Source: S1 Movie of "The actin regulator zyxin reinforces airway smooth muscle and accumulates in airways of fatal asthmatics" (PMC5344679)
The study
The authors ask what the actin-associated protein zyxin does when cells and airways are briefly stretched, as airway smooth muscle is during a deep breath. They use mouse and human cells, mouse lung slices and human airway tissue, with and without zyxin.

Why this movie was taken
It follows zyxin and actin live in one cell through a single stretch. The cell is a zyxin-/- mouse embryonic fibroblast re-expressing zyxin as a GFP fusion, plus Lifeact-mApple, which labels filamentous actin including stress fibers. It is stretched once by 10% and released; the text gives an isotropic stretch lasting 4 s. Spinning disk confocal. Layout: zyxin top left (grey), actin top right (grey), overlay bottom left (zyxin green, actin magenta, judged from the frames), clock bottom right. The clock runs from 0 to 990 s over 100 frames, so about 10 s per frame. The white oval beside the clock is not explained; it may mark the stretch state (unsure). The frame of the stretch is not stated. No scale bar.

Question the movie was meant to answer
Where are zyxin and actin in the cell before and after a brief stretch, and does either distribution change, where and when?

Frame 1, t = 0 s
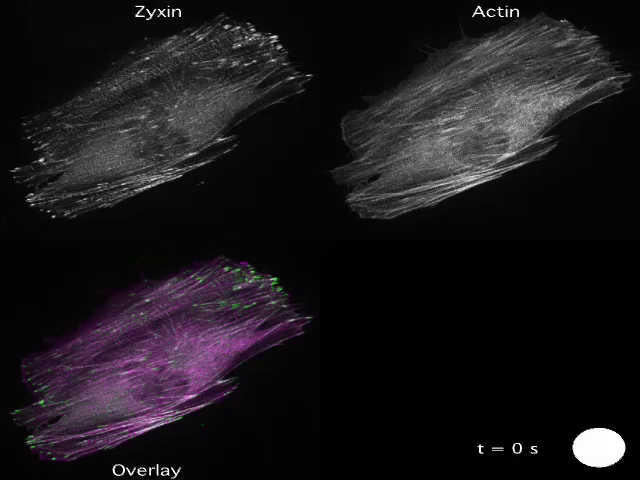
This fibroblast is holding itself under tension, pulling on its substrate through stress fibers anchored at focal adhesions. Lifeact shows actin bundles running mostly along the cell's long axis, with an especially dense set along one long edge. Myosin II, unlabelled here, is known to contract such bundles, while integrin adhesions pass the force to the substrate.

Zyxin-GFP is concentrated in short, elongated plaques at the two ends of the cell, aligned with the fibers that end there, as expected of mature, loaded adhesions. Weaker, partly beaded zyxin lies along the fibers, probably at the α-actinin-rich sites that alternate with myosin. A diffuse zyxin pool fills the thicker cell body around the darker nucleus; part of it may be free to be recruited elsewhere. Zyxin therefore dominates over actin at the adhesions, and the two overlap along many fibers.

In other work, zyxin leaves adhesions or gathers at strained and torn stress fibers, where it brings in α-actinin and VASP to reinforce or repair them. A brief 10% stretch tests whether a transient load redistributes zyxin this way, and whether actin follows. The fibers look largely continuous, without conspicuous zyxin patches at breaks, so this is probably the resting state, although the frame of the stretch is not given.

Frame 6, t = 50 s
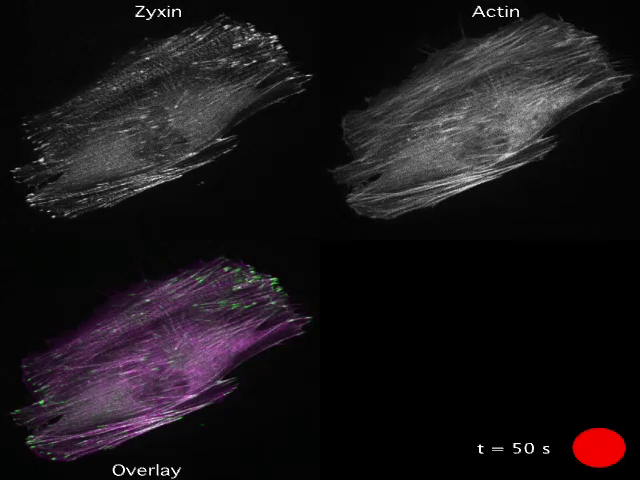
The fibroblast holds a steady mechanical balance over these 50 s, with the same adhesions carrying the same stress fibers. Zyxin plaques stay in place at both ends of the cell, the fainter beads along fibers persist, and Lifeact shows no new gap or local thinning in the bundles. In other work, zyxin exchanges at adhesions within seconds to tens of seconds, so this constancy probably reflects balanced binding and release rather than fixed molecules. It provides a baseline: the cell's resting contraction alone does not visibly move zyxin or tear fibers on this timescale.

The marker beside the clock changes at 50 s, probably signalling the stretch. Yet the cell is not visibly 10% larger, so this image was probably taken just before the 4 s stretch or after release. If after, the cell has recovered its outline and neither protein has visibly redistributed yet; the next frames should distinguish these possibilities.

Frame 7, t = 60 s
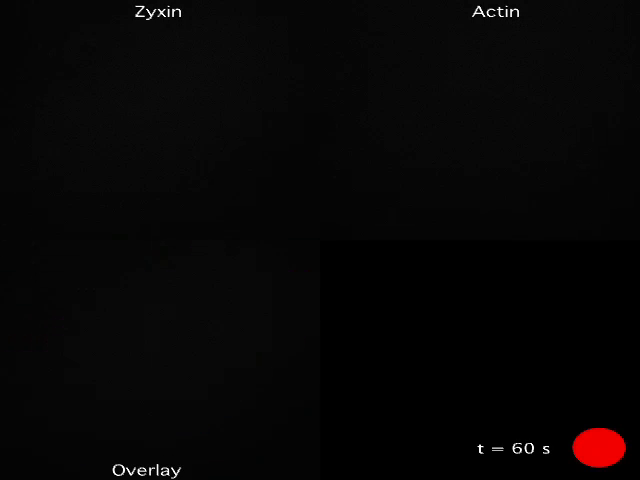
The fibroblast is probably being stretched now, or has just been released, but its response cannot be read from this frame. Zyxin and Lifeact vanish together, leaving only a faint, featureless haze. Two different proteins cannot plausibly leave adhesions and fibers and dim this far within 10 s and in step, so the elastic substrate has most likely carried the cell out of the confocal plane. This is not evidence of zyxin release, actin disassembly or cell detachment.

The timing favours the 50 s image being the last view before the load, although the marker had already changed. During an isotropic 10% stretch, adhesions should pass the substrate's strain into the stress fibers, lengthening them faster than they can remodel. In other work, such strain can recruit zyxin or tear fibers, while sudden release can leave them slack. Which occurs here must be judged once the cell is back in focus, against the 0–50 s baseline.

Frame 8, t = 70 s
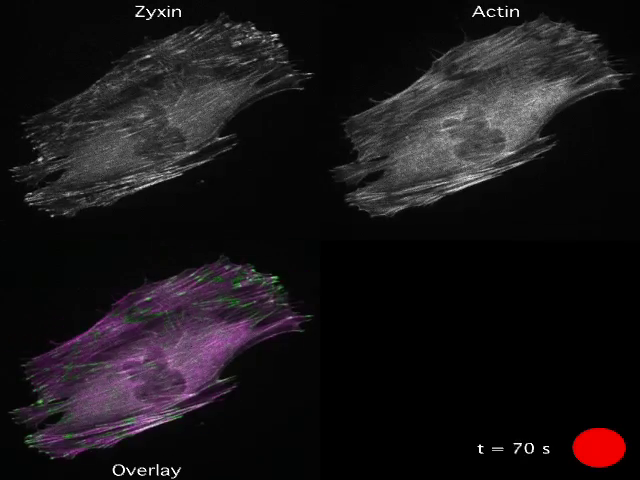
The fibroblast comes out of the stretch with its adhesions in place but its actin damaged. By 70 s Lifeact has dropped sharply in patches across the stress fibers. The largest is a gap near the long edge away from the nucleus, where several fibers that were continuous at 50 s are interrupted and the signal relative to neighbouring fibers has halved. Smaller thinned stretches cut the bundle along the opposite edge and fibers near the cell ends. The likeliest reading is that the strain, or the sudden release, tore or pulled apart these fibers. In bladder smooth muscle, a 4 s, 10% stretch lowers F-actin by about half (PMC2917357).

Zyxin loses its regular beads where actin is lost, and begins to appear instead as smooth streaks in and around the thinned patches. In other work it reaches strained stress fibers within seconds (PMC3749209), so this is probably the start of a repair response. End plaques persist but look dimmer, partly perhaps because focus is still settling.

Thin actin margins have also drawn back on both long sides, leaving fine retraction fibers and a cell area about 7% smaller. The whole image has barely shifted, so the load is probably off, although the marker is still on.

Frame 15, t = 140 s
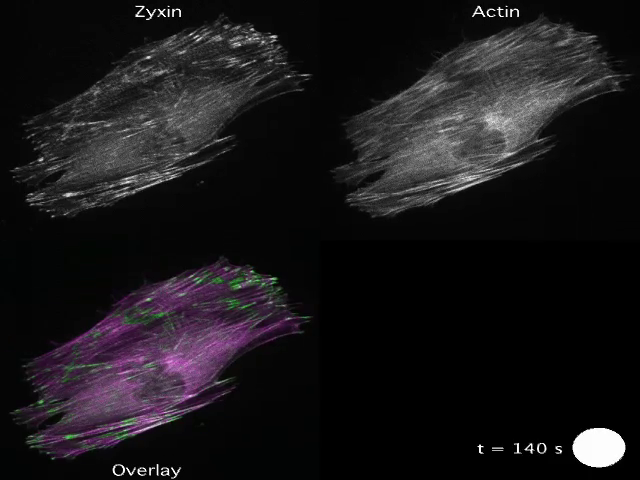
The fibroblast now recruits zyxin to its damaged stress fibers. Zyxin at the sites where actin thinned rises steeply until about 90 s, then more slowly, reaching nearly twice its pre-stretch level by 140 s. It forms streaks along the interrupted fibers near the long edge away from the nucleus, bright spots in the opposite bundle, and a line crossing fibers near one cell end. Lifeact in the largest gap starts to return as thin filaments cross it. Zyxin therefore leads and actin follows, as expected if zyxin brings in α-actinin and VASP to crosslink and rebuild the fiber, though neither partner is labelled here. End plaques recover part of their dimming.

Actin also begins to gather on one side of the nucleus. The Lifeact patch appears at about 120 s and is bright by 140 s, while the cytoplasm next to it dims; zyxin does not concentrate there. Calcium-triggered INF2 assembly moves actin from cortex to perinuclear region within a minute (PMC5140269) and could contribute, as could local contraction drawing filaments in.

Zyxin inside the nucleus starts to rise while Lifeact there does not, so a focus change is unlikely to explain it. The marker is off by 90 s, so it probably brackets the stretch period.

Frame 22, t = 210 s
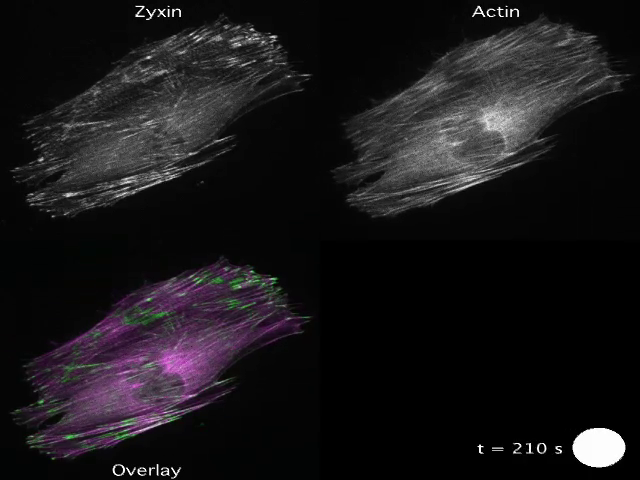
The fibroblast holds zyxin on its damaged fibers while it keeps gathering actin beside the nucleus. Zyxin at the strained sites still creeps upward, so recruitment is nearing a plateau rather than ending. Lifeact in the largest gap regains only a little more relative to neighbouring fibers, so rebuilding is much slower than zyxin's arrival.

The juxtanuclear Lifeact patch brightens strongly until about 190 s, then only slightly. The cytoplasm next to it loses Lifeact over the same period, about a quarter since 70 s, so filaments or monomer are probably being drawn from nearby rather than simply added. Calcium-triggered INF2 actin in other cells lasts one to a few minutes (PMC5140269), so duration alone does not exclude it, but the slow onset and one-sided position fit less well with its usual perinuclear ring. Contraction of a local network, or assembly around the centrosome or Golgi, remains possible.

Zyxin does not concentrate in the patch, which therefore probably lacks the strained bundles that attract it. The nucleus, earlier darker than the surrounding cytoplasm in zyxin, is now almost as bright. Lifeact still shows it dark, so zyxin has probably entered, by faster import, slower export or a leakier envelope.

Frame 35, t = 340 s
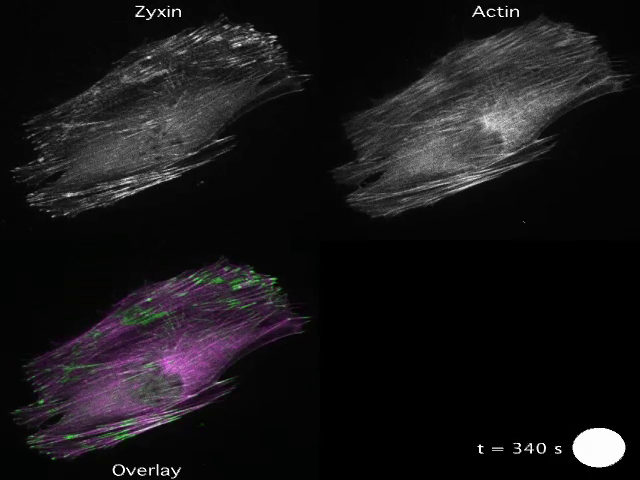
The fibroblast is in its most zyxin-loaded state, with damaged fibers still being rebuilt. Zyxin at the strained sites reaches about twice its pre-stretch level: streaks fill much of the former gap near the long edge away from the nucleus, and spots stay bright in the opposite bundle. Lifeact now crosses that gap as faint, parallel fibers, although the region is still weaker than its neighbours. This persistence fits continuing reinforcement: actin has not fully returned, so zyxin's binding sites probably remain.

The actin gathered beside the nucleus holds until about 300 s and only then begins to shrink. At 340 s it is still a large, bright patch. The neighbouring cytoplasm had reached its lowest Lifeact at about 250 s and is already refilling, which suggests that actin is returning to where it came from, by relaxation of a contracted network or by depolymerization and reassembly. Short streaks on another side of the nucleus fade as well.

Zyxin in the nucleus has risen to match the surrounding cytoplasm, leaving dark, nucleolus-like spots, while Lifeact still shows the nucleus dark. The rise is therefore specific to zyxin and hard to put down to focus. Its slower course than recruitment to the fibers makes it a separate response.

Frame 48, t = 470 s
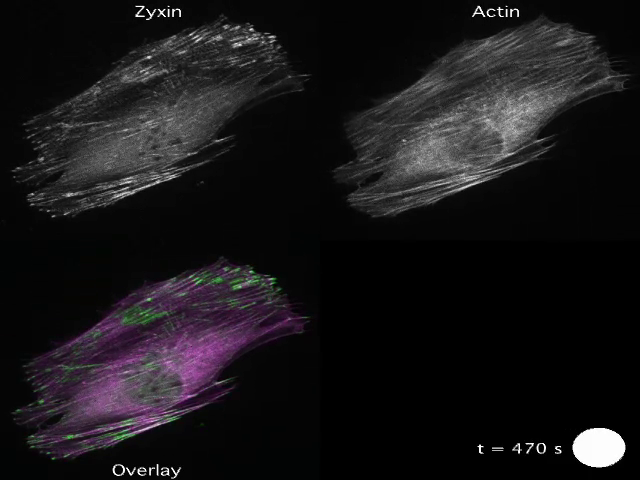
The fibroblast finishes dispersing the actin it gathered beside its nucleus and moves past the peak of zyxin recruitment. The Lifeact patch loses most of its bright core by about 400 s, then fades slowly, leaving a faint trace at 470 s; the neighbouring cytoplasm has largely regained its signal. This was one transient episode of five to six minutes, probably a temporary redistribution of actin, although spontaneous turnover cannot be excluded without an unstretched control.

Zyxin stays on the strained fibers. In the largest former gap it reaches its maximum between about 400 and 470 s, while the average over all the strained sites has just begun to fall. Lifeact there keeps closing on neighbouring fibers, partly because they fade. In other work, zyxin at spontaneous strain sites dissipates in less than ten minutes as actin is restored (PMC3749209); slower decay here could reflect wider damage from a whole-cell stretch.

Zyxin in the nucleus has stopped rising and remains about level with the cytoplasm, so entry and exit are probably balanced again. End plaques persist at both cell ends, but those at the narrow tip on the nucleus side have lost about half of their zyxin since the stretch, so not all anchorages are equally stable.

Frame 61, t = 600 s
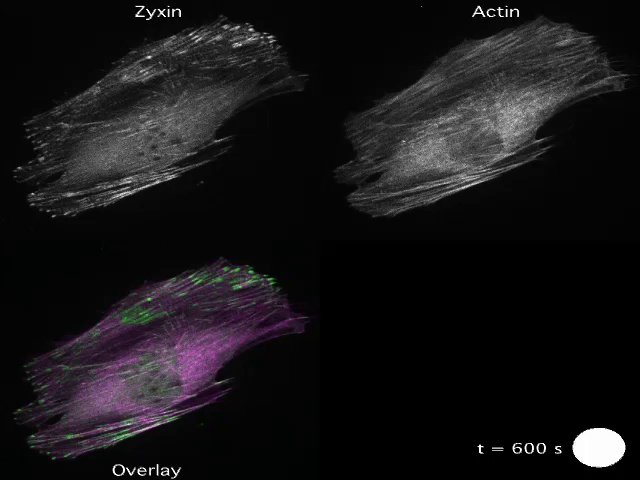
The fibroblast is winding down its repair response. Zyxin on the strained fibers now declines clearly, both in the streaks near the long edge away from the nucleus and in the spots of the opposite bundle, while Lifeact in the former gap comes closer to its neighbours. Zyxin leaving as the actin deficit closes is what a repair complex should do, since fewer strained filaments remain to hold it. The cluster nevertheless stays brighter than before the stretch.

The remaining Lifeact from the juxtanuclear patch merges into the diffuse signal, and no second build-up follows. Zyxin stays in the nucleus at about the cytoplasmic level.

The framework also begins to let go at its weakest anchorages. The free tip of one fiber in the bundle along the nucleus-side edge starts to draw back, and the adjoining concave cell edge retreats. Zyxin dims at the end plaques too. Slow loss of tension or adhesion turnover would explain both. Bleaching alone would not, because zyxin in plaques and fibers falls more than the diffuse pool.

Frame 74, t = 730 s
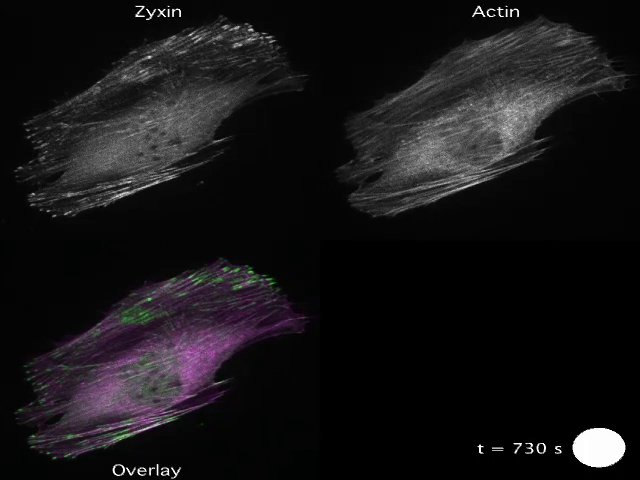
The fibroblast keeps releasing zyxin from its strained fibers and, more slowly, from its anchorages. Zyxin in the former gap continues to fall, while Lifeact there is now nearly as strong as in neighbouring fibers. This fits completed or nearly completed repair, although part of the match comes from the neighbours fading.

Plaques at both cell ends remain in place but also dim, so the loss of zyxin is not confined to the strained sites. The diffuse zyxin in the cell body does not fall with them, which argues against simple bleaching and suggests that bound zyxin is returning to the soluble pool. A gradual fall in tension could cause this, because zyxin's binding to adhesions and fibers depends on force; slight defocus may add to it.

The free tip of the bundle along the nucleus-side edge continues to retract, by about 1-2% of the cell's length in this interval, so its anchorage is still slipping rather than re-secured. The nearby concave edge draws back with it. Lifeact shows no second build-up beside the nucleus, and zyxin remains in the nucleus.

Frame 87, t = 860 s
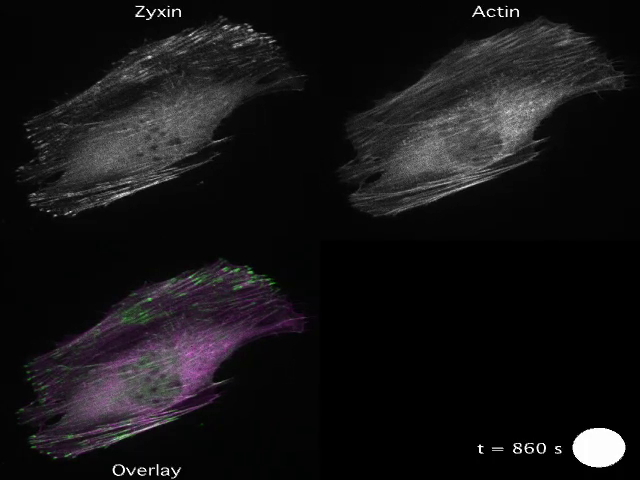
The fibroblast gives up one weak anchorage while its main framework holds. In the bundle along the nucleus-side edge, one fiber's free tip retracts faster than before, by about 2-3% of the cell's length, while its neighbour largely keeps its position. Lifeact and zyxin shorten together there, so a whole fiber end is sliding, probably as a weak adhesion slips and myosin takes up the slack; zyxin is not merely leaving an intact fiber.

Zyxin on the strained fibers near the opposite edge continues to decline, and Lifeact in the former gap now equals that in neighbouring fibers. The actin deficit made by the stretch is therefore gone, while a remnant of the zyxin that marked it persists. End plaques stay distinct, yet they lose zyxin as well. Diffuse zyxin in the cell body changes little, so release into the soluble pool, with lower tension or slow adhesion turnover, seems likelier than bleaching.

Actin does not build up again beside the nucleus. These late changes could be ordinary remodelling, or a slow relaxation after the stretch.

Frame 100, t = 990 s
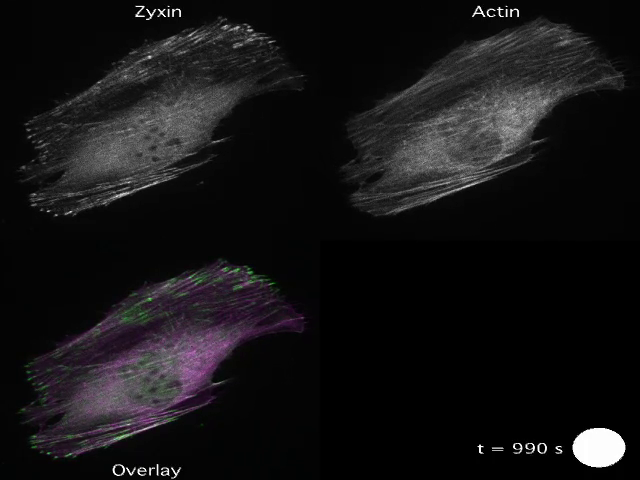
The fibroblast ends the recording still anchored, but slowly contracting at its weak edges. The slipping fiber along the nucleus-side edge keeps shortening to the end, more slowly than before, to a total of about 7% of the cell's length since 470 s, while its neighbour moves little. Myosin's pull still exceeds that anchorage's grip.

Zyxin at the strained sites is now close to its pre-stretch level on average, although the streaks near the long edge away from the nucleus remain visible. Lifeact there stays level with neighbouring fibers. Plaques at both cell ends persist but carry less zyxin, so the late loss is general. Since diffuse zyxin in the cell body hardly falls, bleaching cannot account for most of it; a drop in tension is more likely, with some defocus.

Across the movie, the stretch was followed by gaps in stress fibers within 20 s, zyxin recruitment there within tens of seconds, actin recovery over minutes and zyxin release over about ten more. A transient actin build-up beside the nucleus, without zyxin, and a lasting rise of zyxin in the nucleus accompanied it. One cell without an unstretched control cannot prove that the stretch caused them, and the moment of damage was out of focus.

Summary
This fibroblast carries its own tension through stress fibers anchored at zyxin-rich adhesions. Until 50 s zyxin marks plaques at both ends and beads along continuous fibers. The stretch falls between 50 and 70 s, when the 60 s image loses focus.

By 70 s actin is interrupted in patches, most clearly across several fibers near the long edge away from the nucleus, where Lifeact relative to its neighbours has halved. Thin margins have drawn back and the cell area is about 7% smaller. Zyxin loses its beads there, then collects on the thinned fibers as streaks: most of the rise comes by 90 s, and it peaks at about twice the starting level near 340-470 s. Actin returns more slowly, matching its neighbours by about 860 s, while zyxin declines and is near its starting level by 990 s. This fits strained or torn fibers recruiting zyxin for repair.

Actin also gathers beside the nucleus from about 120 s, holds to about 300 s and disperses by about 470 s, as the neighbouring cytoplasm loses and regains signal. Late on, end plaques lose zyxin and one weakly anchored fiber slides back by about 7% of the cell's length.

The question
The movie answers it for one cell. Before the stretch, zyxin is in adhesion plaques and, more weakly, in beads along actin fibers. Afterwards it keeps the plaques but gathers within the fiber bundles where Lifeact has dropped: near the long edge away from the nucleus, in the opposite bundle and near the cell ends. It is visible at 70 s, strong by 90-140 s, highest at 340-470 s and mostly gone by 990 s. Actin is lost in patches at once and recovers over minutes; it also passes through a juxtanuclear build-up that zyxin does not share. The moment of damage is unseen. Without an unstretched cell or one lacking zyxin here, the movie cannot show that the stretch caused every change or that zyxin is needed for recovery.

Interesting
1. Zyxin appears to enter the nucleus. It is darker than the cytoplasm until 70 s, rises from about 90 s, nearly matches the cytoplasm by 180-210 s and stays there, around dark, nucleolus-like spots. Lifeact shows no parallel rise during this time, which argues against focus drift. Zyxin carries a nuclear export signal and enters endothelial nuclei within minutes of cyclic stretch (PMC8640458); a leakier nuclear envelope is another possibility. Fairly sure of the rise, unsure of the cause. Test with z-stacks, unstretched controls, export blockade and a nuclear-integrity marker.

2. Actin builds up transiently on one side of the nucleus without zyxin. It could be calcium-triggered INF2 assembly, which also draws actin from the cortex (PMC5140269), centrosomal or Golgi-associated assembly, or contraction of existing filaments. Sure of the event, unsure of the cause. Test with calcium imaging, organelle markers, and formin, Arp2/3 or myosin inhibition.

3. Zyxin outlasts much of the actin deficit. It arrives in tens of seconds but takes about ten minutes to leave, longer than in spontaneous strain sites, which clear in less than ten minutes (PMC3749209). Damage across several fibers may take longer to rebuild, or returning tension may keep filaments strained. Sure of the timing in this cell, unsure of the reason. Test with smaller stretches, traction-force imaging and labelled α-actinin and VASP.

